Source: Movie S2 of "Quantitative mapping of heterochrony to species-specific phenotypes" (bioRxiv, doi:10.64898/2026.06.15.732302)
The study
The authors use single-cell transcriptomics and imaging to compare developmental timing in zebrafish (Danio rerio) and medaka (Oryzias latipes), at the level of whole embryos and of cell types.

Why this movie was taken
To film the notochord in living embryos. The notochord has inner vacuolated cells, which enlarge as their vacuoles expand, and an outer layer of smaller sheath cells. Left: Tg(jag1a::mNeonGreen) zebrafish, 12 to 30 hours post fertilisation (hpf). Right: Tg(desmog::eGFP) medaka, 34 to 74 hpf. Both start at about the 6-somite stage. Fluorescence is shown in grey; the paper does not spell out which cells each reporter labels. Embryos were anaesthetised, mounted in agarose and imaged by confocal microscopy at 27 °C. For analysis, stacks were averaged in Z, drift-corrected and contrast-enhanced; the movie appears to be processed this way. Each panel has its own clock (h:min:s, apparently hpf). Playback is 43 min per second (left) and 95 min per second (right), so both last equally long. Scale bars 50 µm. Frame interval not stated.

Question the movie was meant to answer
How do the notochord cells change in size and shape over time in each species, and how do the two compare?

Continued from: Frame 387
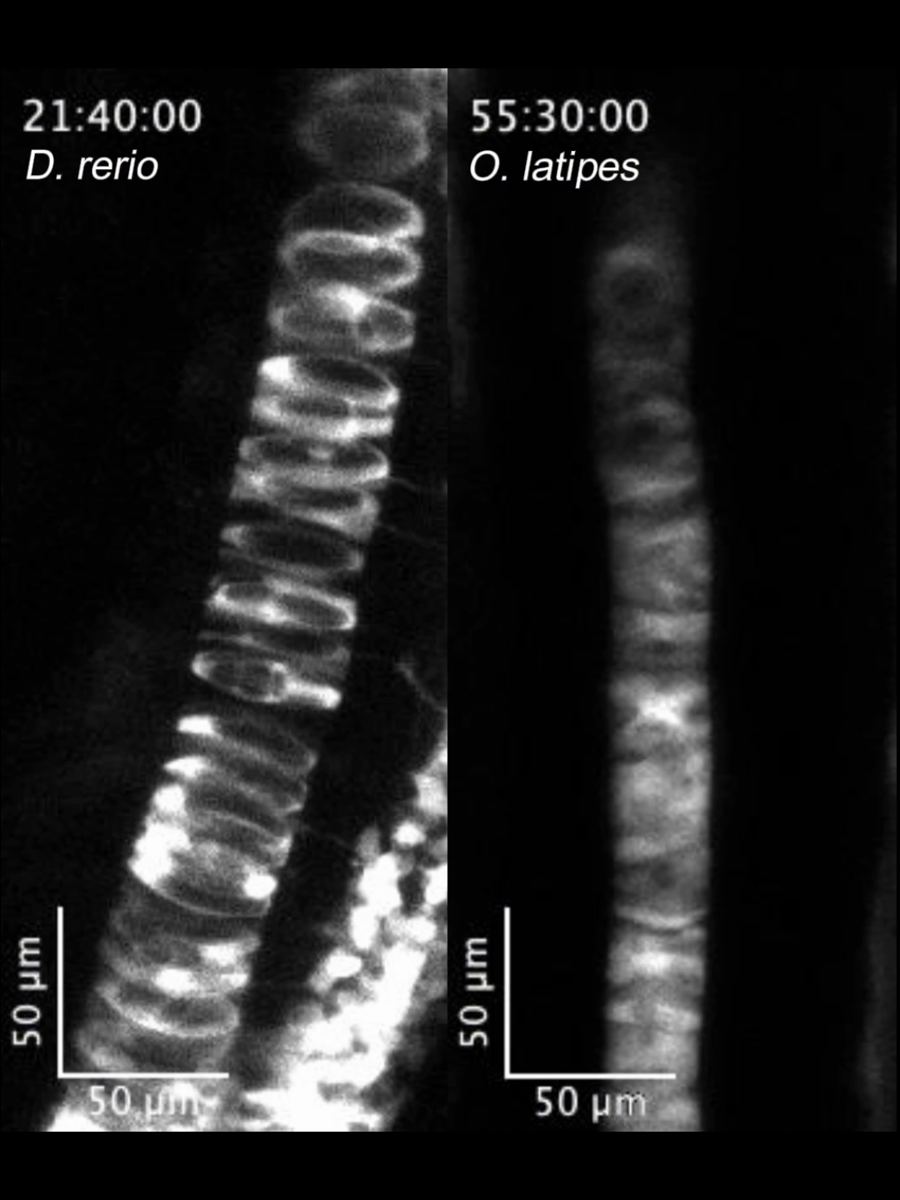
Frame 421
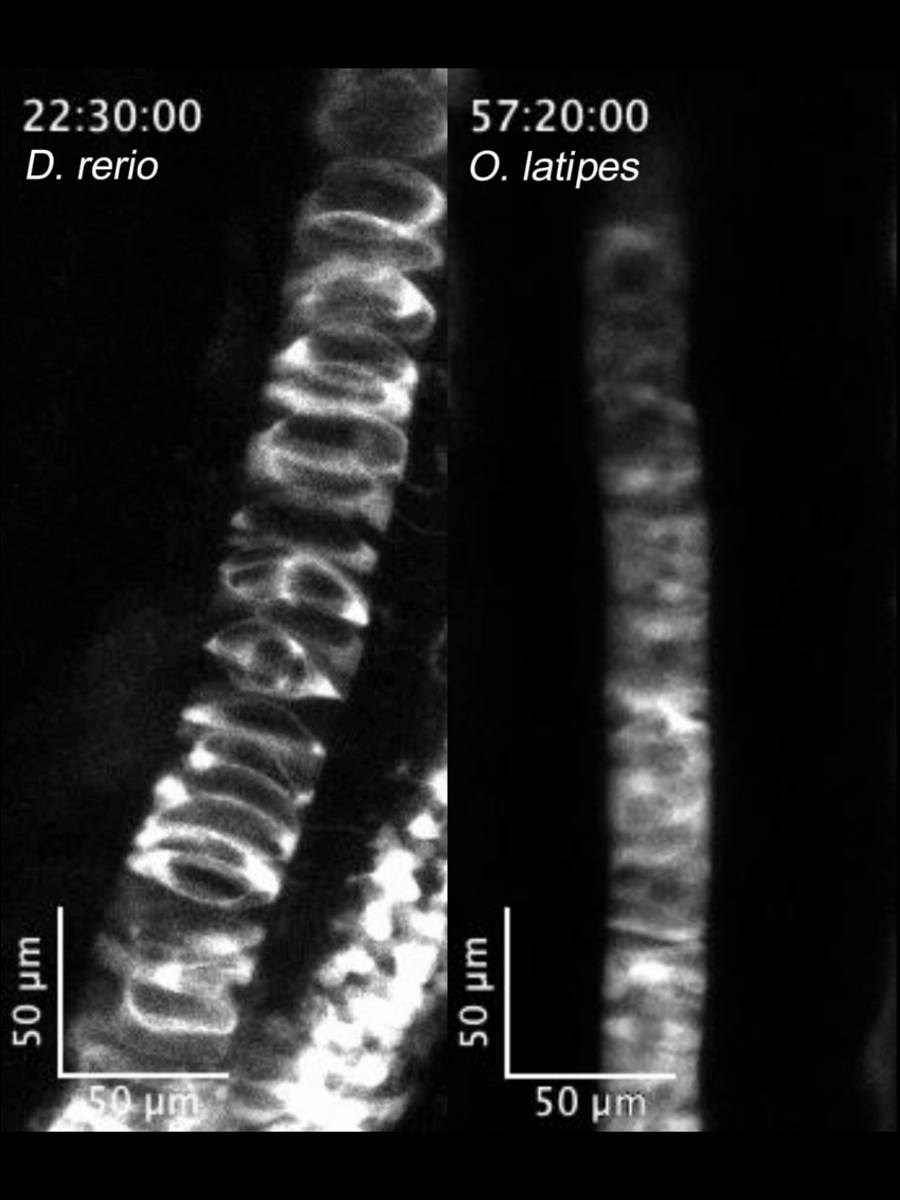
Zebrafish notochord cells keep inflating and are now packing against each other as rounded, wedge-fitting cells rather than flat discs. The bulky edge mass of jag1a reporter lower in the column thins into separate arcs, and the bright cell at its base opens into a clear oval with signal left mainly in its pointed corners, where cytoplasm is probably squeezed between bulging neighbours. Higher up, two compartments flanking a bright spot become one deeper oval with only a faint partition, consistent with fusion or with overlap in depth. Mid-column, the lens-shaped cell still holds several compartments. Many outlines change together after about 22:10, so a small tilt or focus shift may contribute. Landmark cells about 200 µm apart separate by several micrometres, supporting gradual lengthening.

In medaka, the X-shaped junction becomes lopsided above newly distinct round pockets, suggesting vacuolation in more cells. The upper ringed pocket stays near 10 µm, so vacuole growth is slow, but the rod is about 30 µm wide and its landmarks separate by a further 3–4%, so the tissue keeps lengthening.

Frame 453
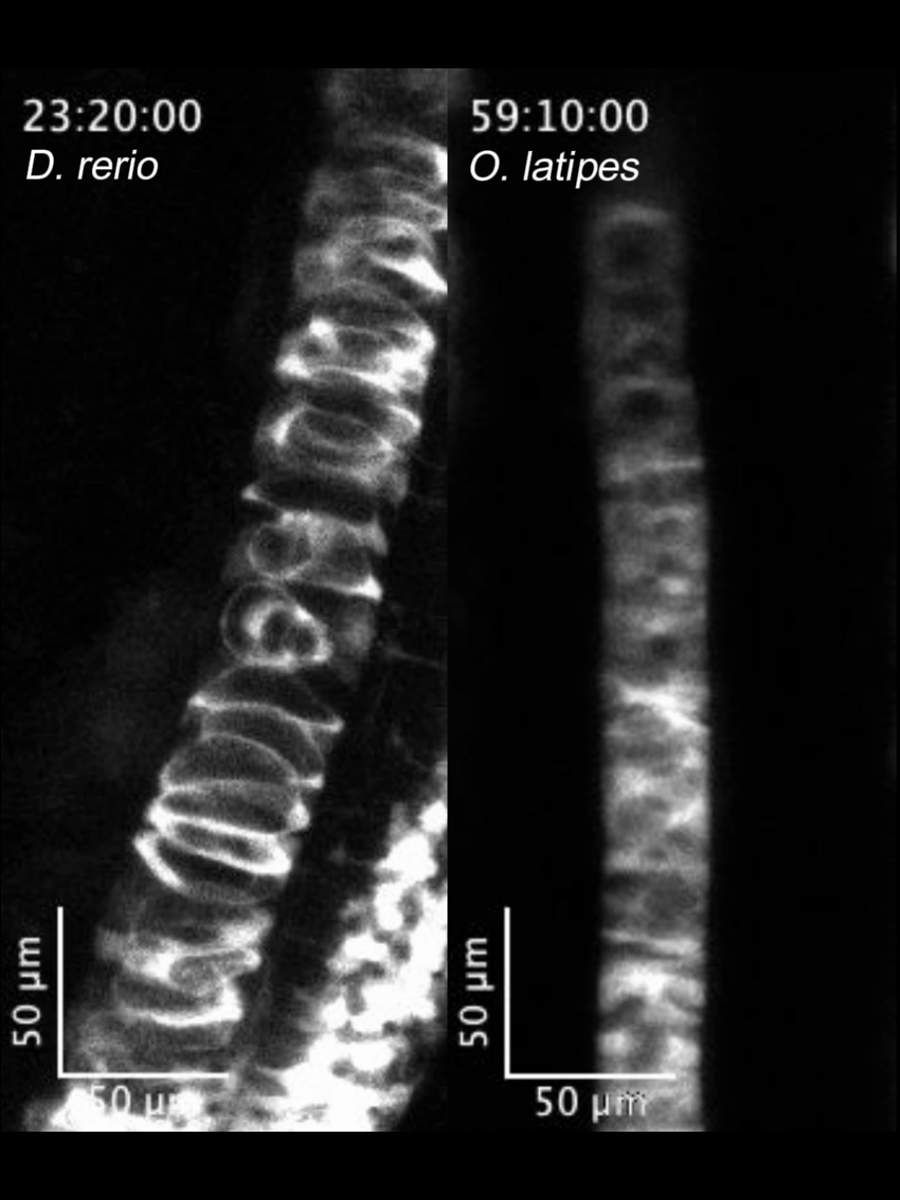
Vacuolated cells in the zebrafish notochord are rounding up and shifting within the crowded column. Mid-column, the lens-shaped cell with several compartments becomes nearly spherical and withdraws its pointed corner from the column's far edge, leaving a dim neighbour beside it. Just above, a bright septum widens and fades while one compartment rounds into a ring about 15 µm across. Pressure may be pushing cells from single file into overlapping positions, though a focus shift could add to this. Higher up, the deeper oval now lies under separate overlapping rims, so whether compartments fused there remains unproven. Lower down, jag1a reporter thins to fine rims around taller, domed cells. Landmarks about 200 µm apart separate by roughly 10 µm in 50 minutes, faster than before, so lengthening is accelerating.

In medaka, the second upper pocket becomes a clear dark oval, and dark pockets lower down gain sharper desmog-positive borders. Landmarks separate by another 7 µm, about 4%, continuing the lengthening, while the rod widens slightly to about 31 µm.

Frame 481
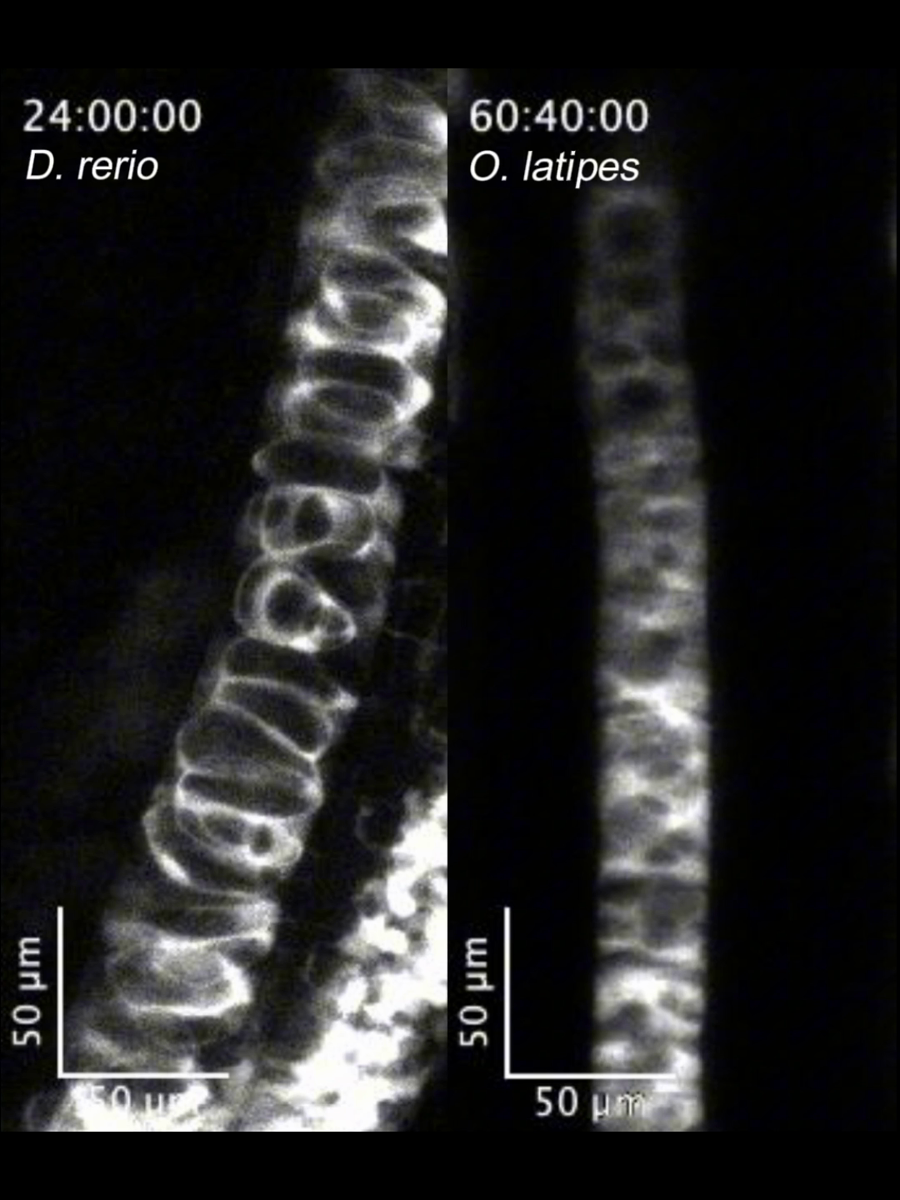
Zebrafish notochord cells keep inflating unevenly, with separate internal compartments growing before a cell is cleared by one large space. In the rounded mid-column cell, several lobes give way to one dominant compartment beside a small one. Fusion or unequal growth could explain this, as could a focus change. Its pointed corner extends again, so the withdrawal I described was temporary. The dim neighbour beside it gains a clearer rim around a dark interior, supporting side-by-side packing of swollen cells. Just above, a second compartment opens beside the first behind a thin septum, and the next cell up blunts from a lens into a sausage shape. Lower down, a bright, flat cell opens a round pocket about 8 µm wide, so vacuolation is spreading to late starters.

In medaka, more dark pockets gain curved desmog-positive rims, especially between the two upper vacuoles and below the X-shaped junction. The upper pocket moves about 6 µm away from that junction while width stays near 31 µm, strengthening the case for lengthening.

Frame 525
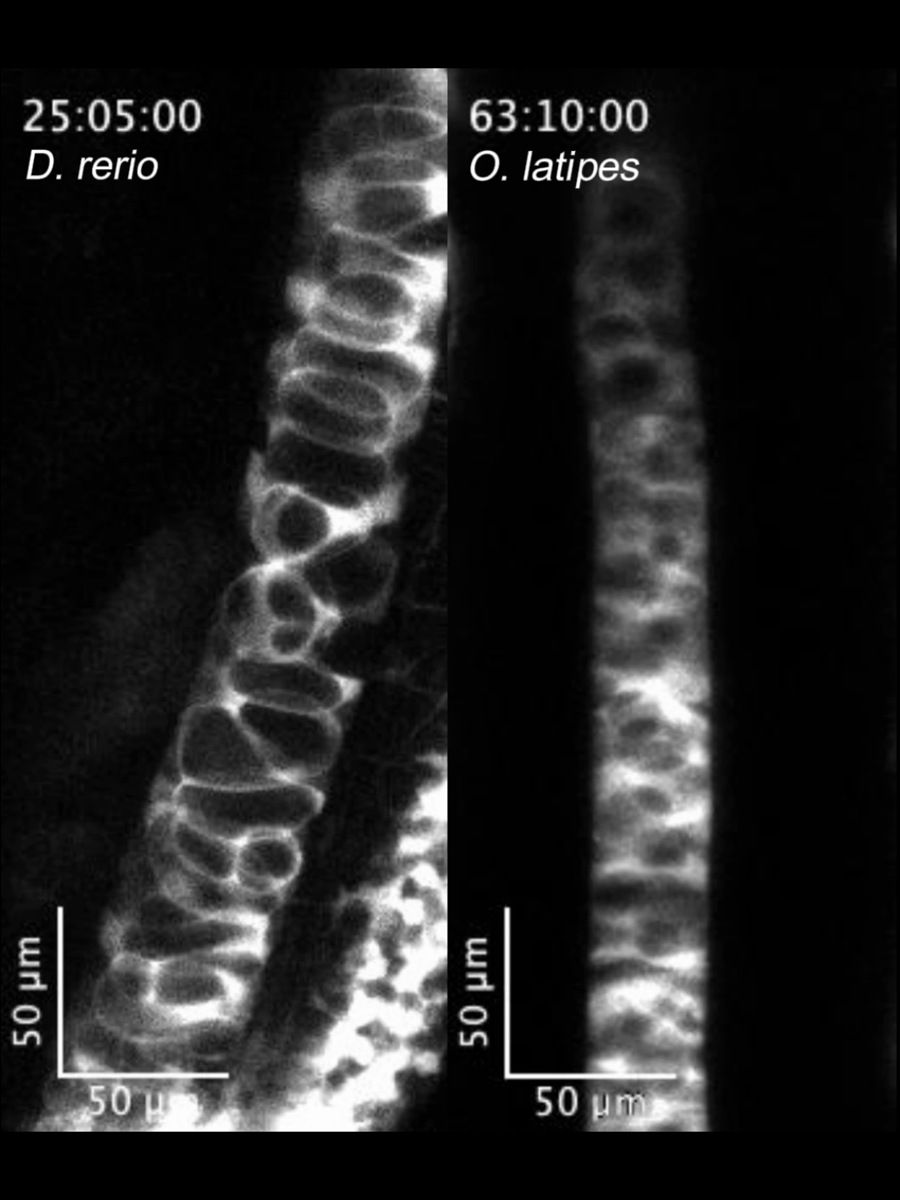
Swelling zebrafish notochord cells are now clearly losing single-file order and sharing the column's width. In the lower column, the oblique wall between two inflated cells steadily steepens, so a stacked pair becomes two wedges lying side by side, probably the packing that best fits large, round cells into a confined tube. Mid-column rims of jag1a reporter form a zigzag, with the formerly dim neighbour now a clear, rounded compartment. The cell just above rounds to one large compartment with cytoplasm packed into a wedge.

Below, a ring about 18 µm across grows from a bright patch beside the small pocket noted last time. That pocket shrinks from view, so it was not the one that expanded. The rounded cell's dominant compartment now appears as two, arguing against fusion there. Cells around the tilting wall separate several micrometres along the axis, and landmarks along the column separate by about 6% in an hour, so lengthening is fast.

In medaka, upper pockets sharpen and move a few micrometres away from the X-shaped junction, while the rod widens from about 32 to 34 µm and landmarks along it separate by 4–5%.

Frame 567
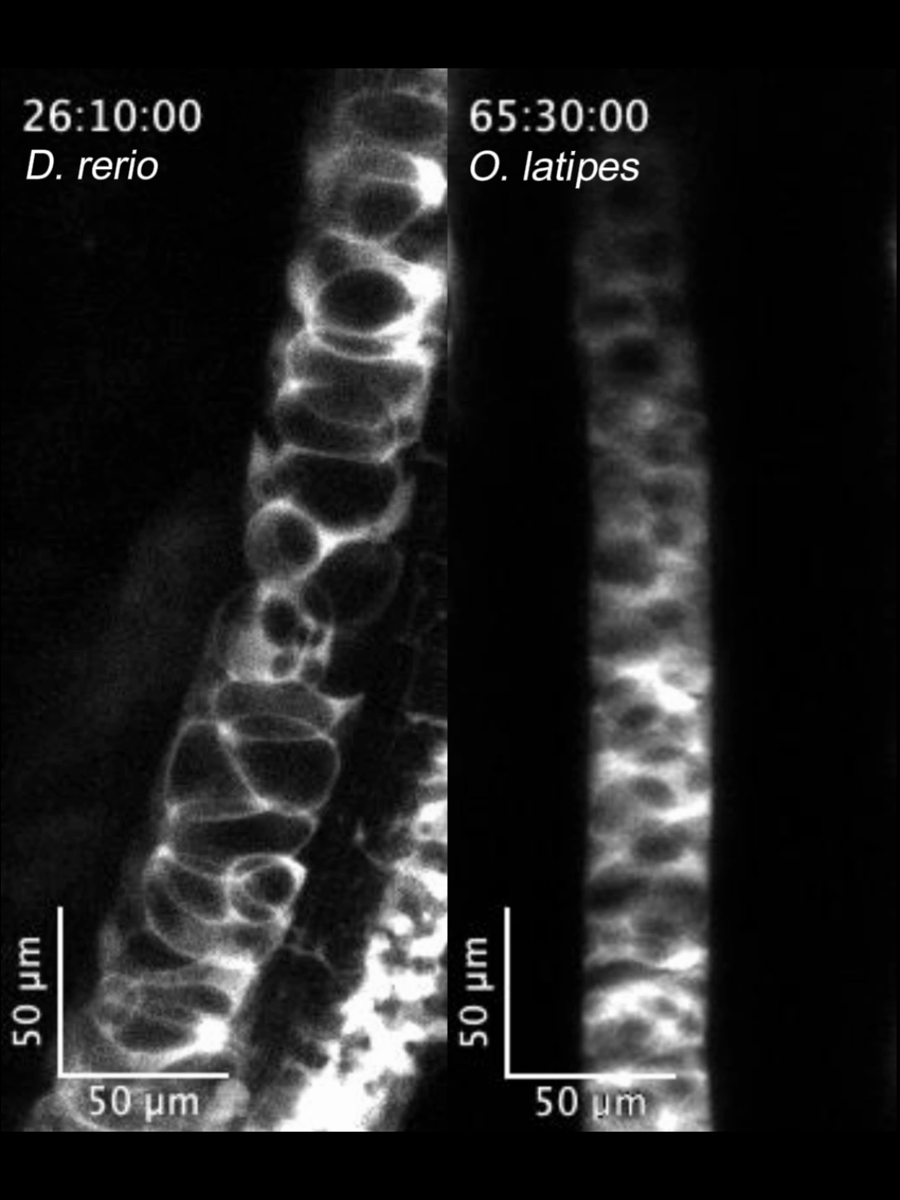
Zebrafish notochord cells are filling the remaining space, swelling and bulging over one another while the column keeps lengthening. In the upper column, one cell's dark oval grows from roughly 25 by 13 to 29 by 18 µm as its jag1a-positive border thins and the cell below is pressed into narrow bands, as expected if vacuole expansion is flattening a neighbour. In the lower column, the tilted-wall pair grows taller, and its rim comes to cross the cell above as a fine arc. These crossing rims probably mark cells overlapping in depth in the averaged stack. Near the bottom, reporter collects into one bright corner beside thin-walled compartments, probably displaced cytoplasm. Inflation is still uneven: the mid-column multi-compartment cell now has one larger space beside several small ones, so there is no simple merging. The upper oval and the lower ring separate by about 7 µm.

In medaka, pockets sharpen only modestly, and the rod looks slightly wider, about 35 to 37 µm, while upper vacuoles move a few micrometres farther from the X-shaped junction.

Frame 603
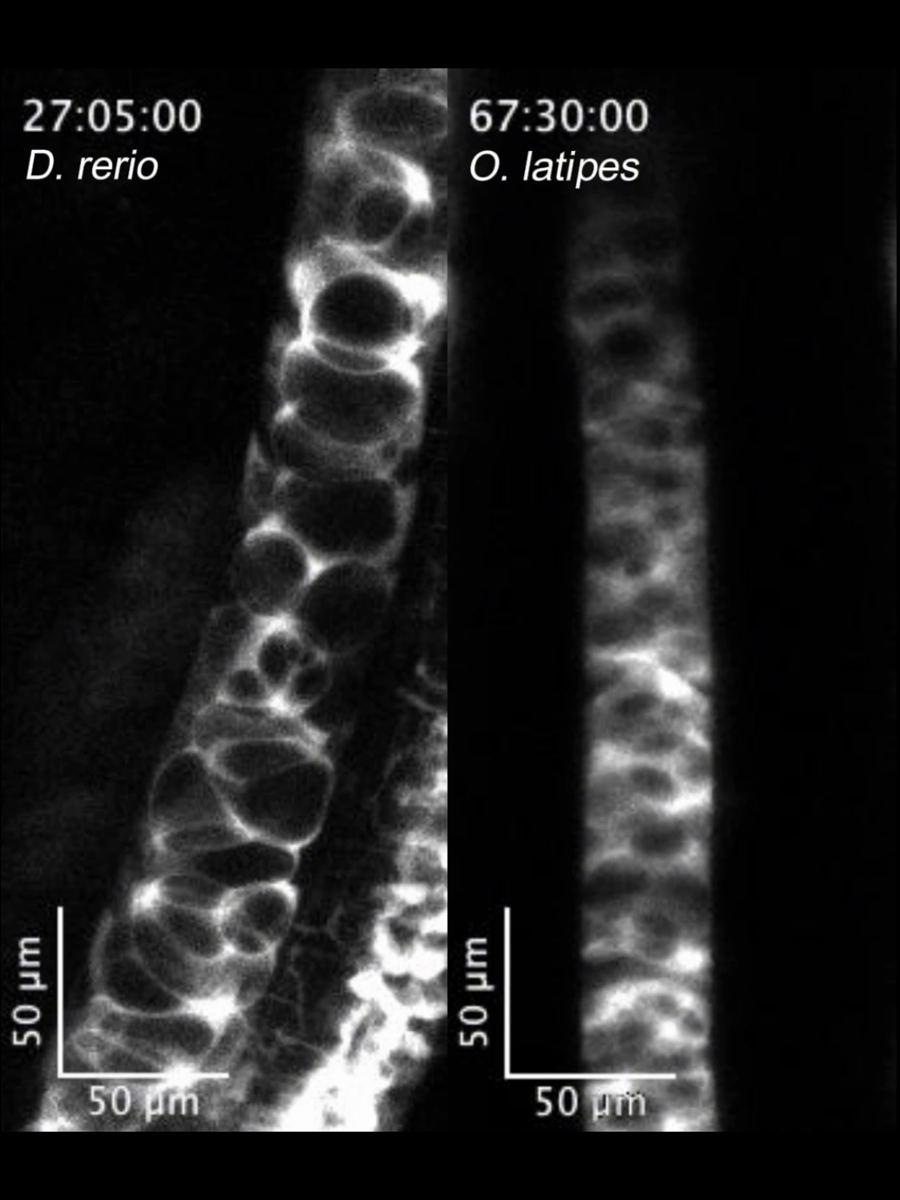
Zebrafish vacuoles are now taking over cell interiors, and the largest cells grow mainly along the axis because the column leaves little room sideways. The upper oval deepens from about 19 to 22 µm while staying near 30 µm wide. The cell below it rounds into one tall compartment and squeezes its lower neighbour into a dim band. In the small round mid-column cell, one vacuole fills the space where jag1a-positive cytoplasm had remained. The multi-compartment cell just below swells into several similar lobes with thin septa, and the lower ring gains a second small pocket, so separate vacuoles keep enlarging without clear fusion. The fine arc above the tilted-wall pair opens into a deeper lens, supporting overlap in depth. The upper oval and lower ring separate by another 6–7 µm, so lengthening continues.

In medaka, desmog-outlined pockets remain small and change little; the rod is perhaps slightly wider, near 38 µm, and its upper vacuoles move about 3 µm farther from the X-shaped junction.

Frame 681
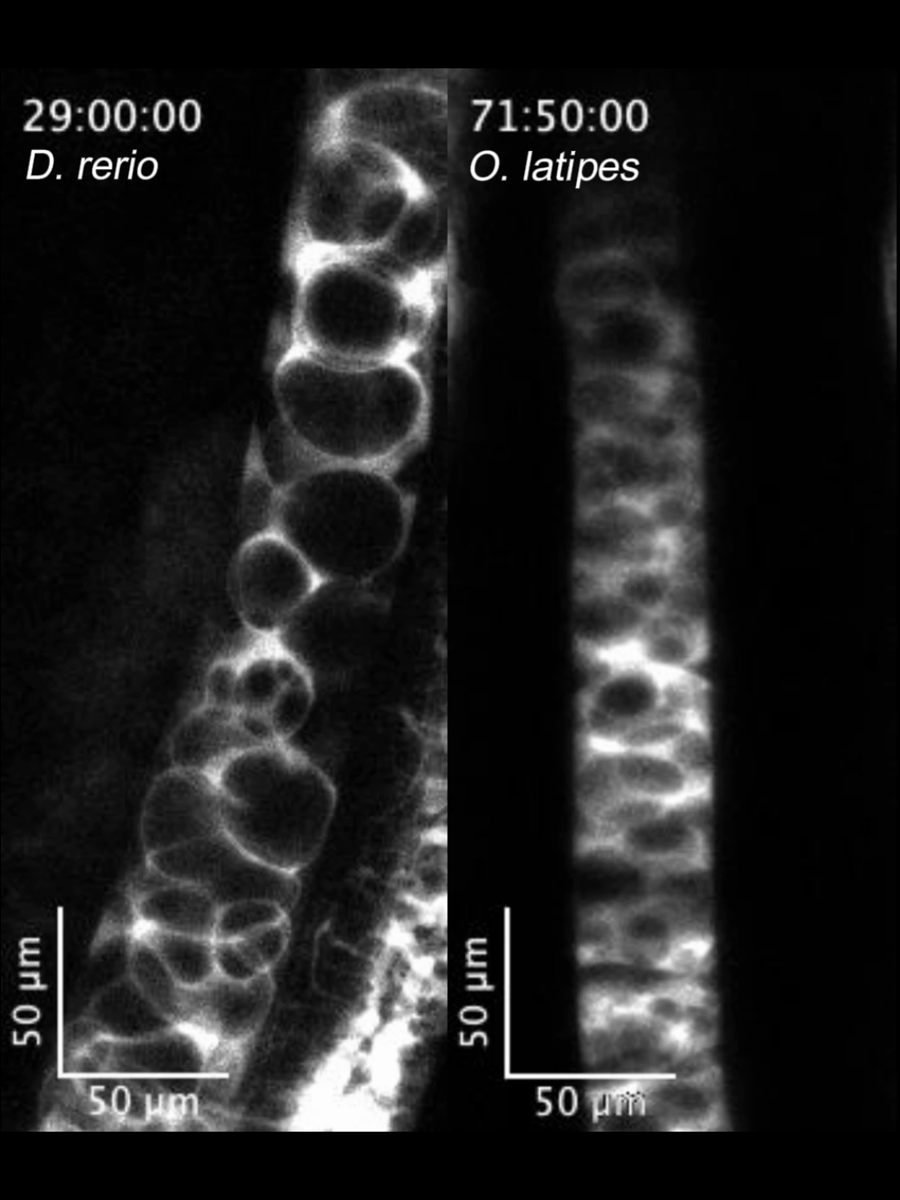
Zebrafish notochord cells are now rounding up under vacuole pressure, and one shows the best candidate yet for vacuole merging. In the larger cell of the tilted-wall pair, the septum below the upper lens fades and retracts between about 27:05 and 27:30, leaving one large space with an inward spur of jag1a reporter. This makes two vacuoles in one cell more likely than the overlapping cells I inferred, although a shift in depth could also remove the septum. Fusion is not general: the multi-compartment cell stays lobed, while the cell below it opens pockets from about 28:20. In other zebrafish work, large pre-vacuolar compartments docked beside the main vacuole for about two hours and fused only about two hours later (PMC7012607), so long-lived lobes may be awaiting fusion. Higher up, one cell deepens from about 25 to 33 µm at nearly constant width, indenting the cell above. A round mid-column cell fades, probably leaving the imaged depth. The upper oval and lower ring separate by several micrometres more.

In medaka, a pocket below the X-shaped junction clears to about 16 by 11 µm and a small ring appears beside the junction. The rod widens slightly to about 40 µm, and lengthening slows to about 2% over these four hours.

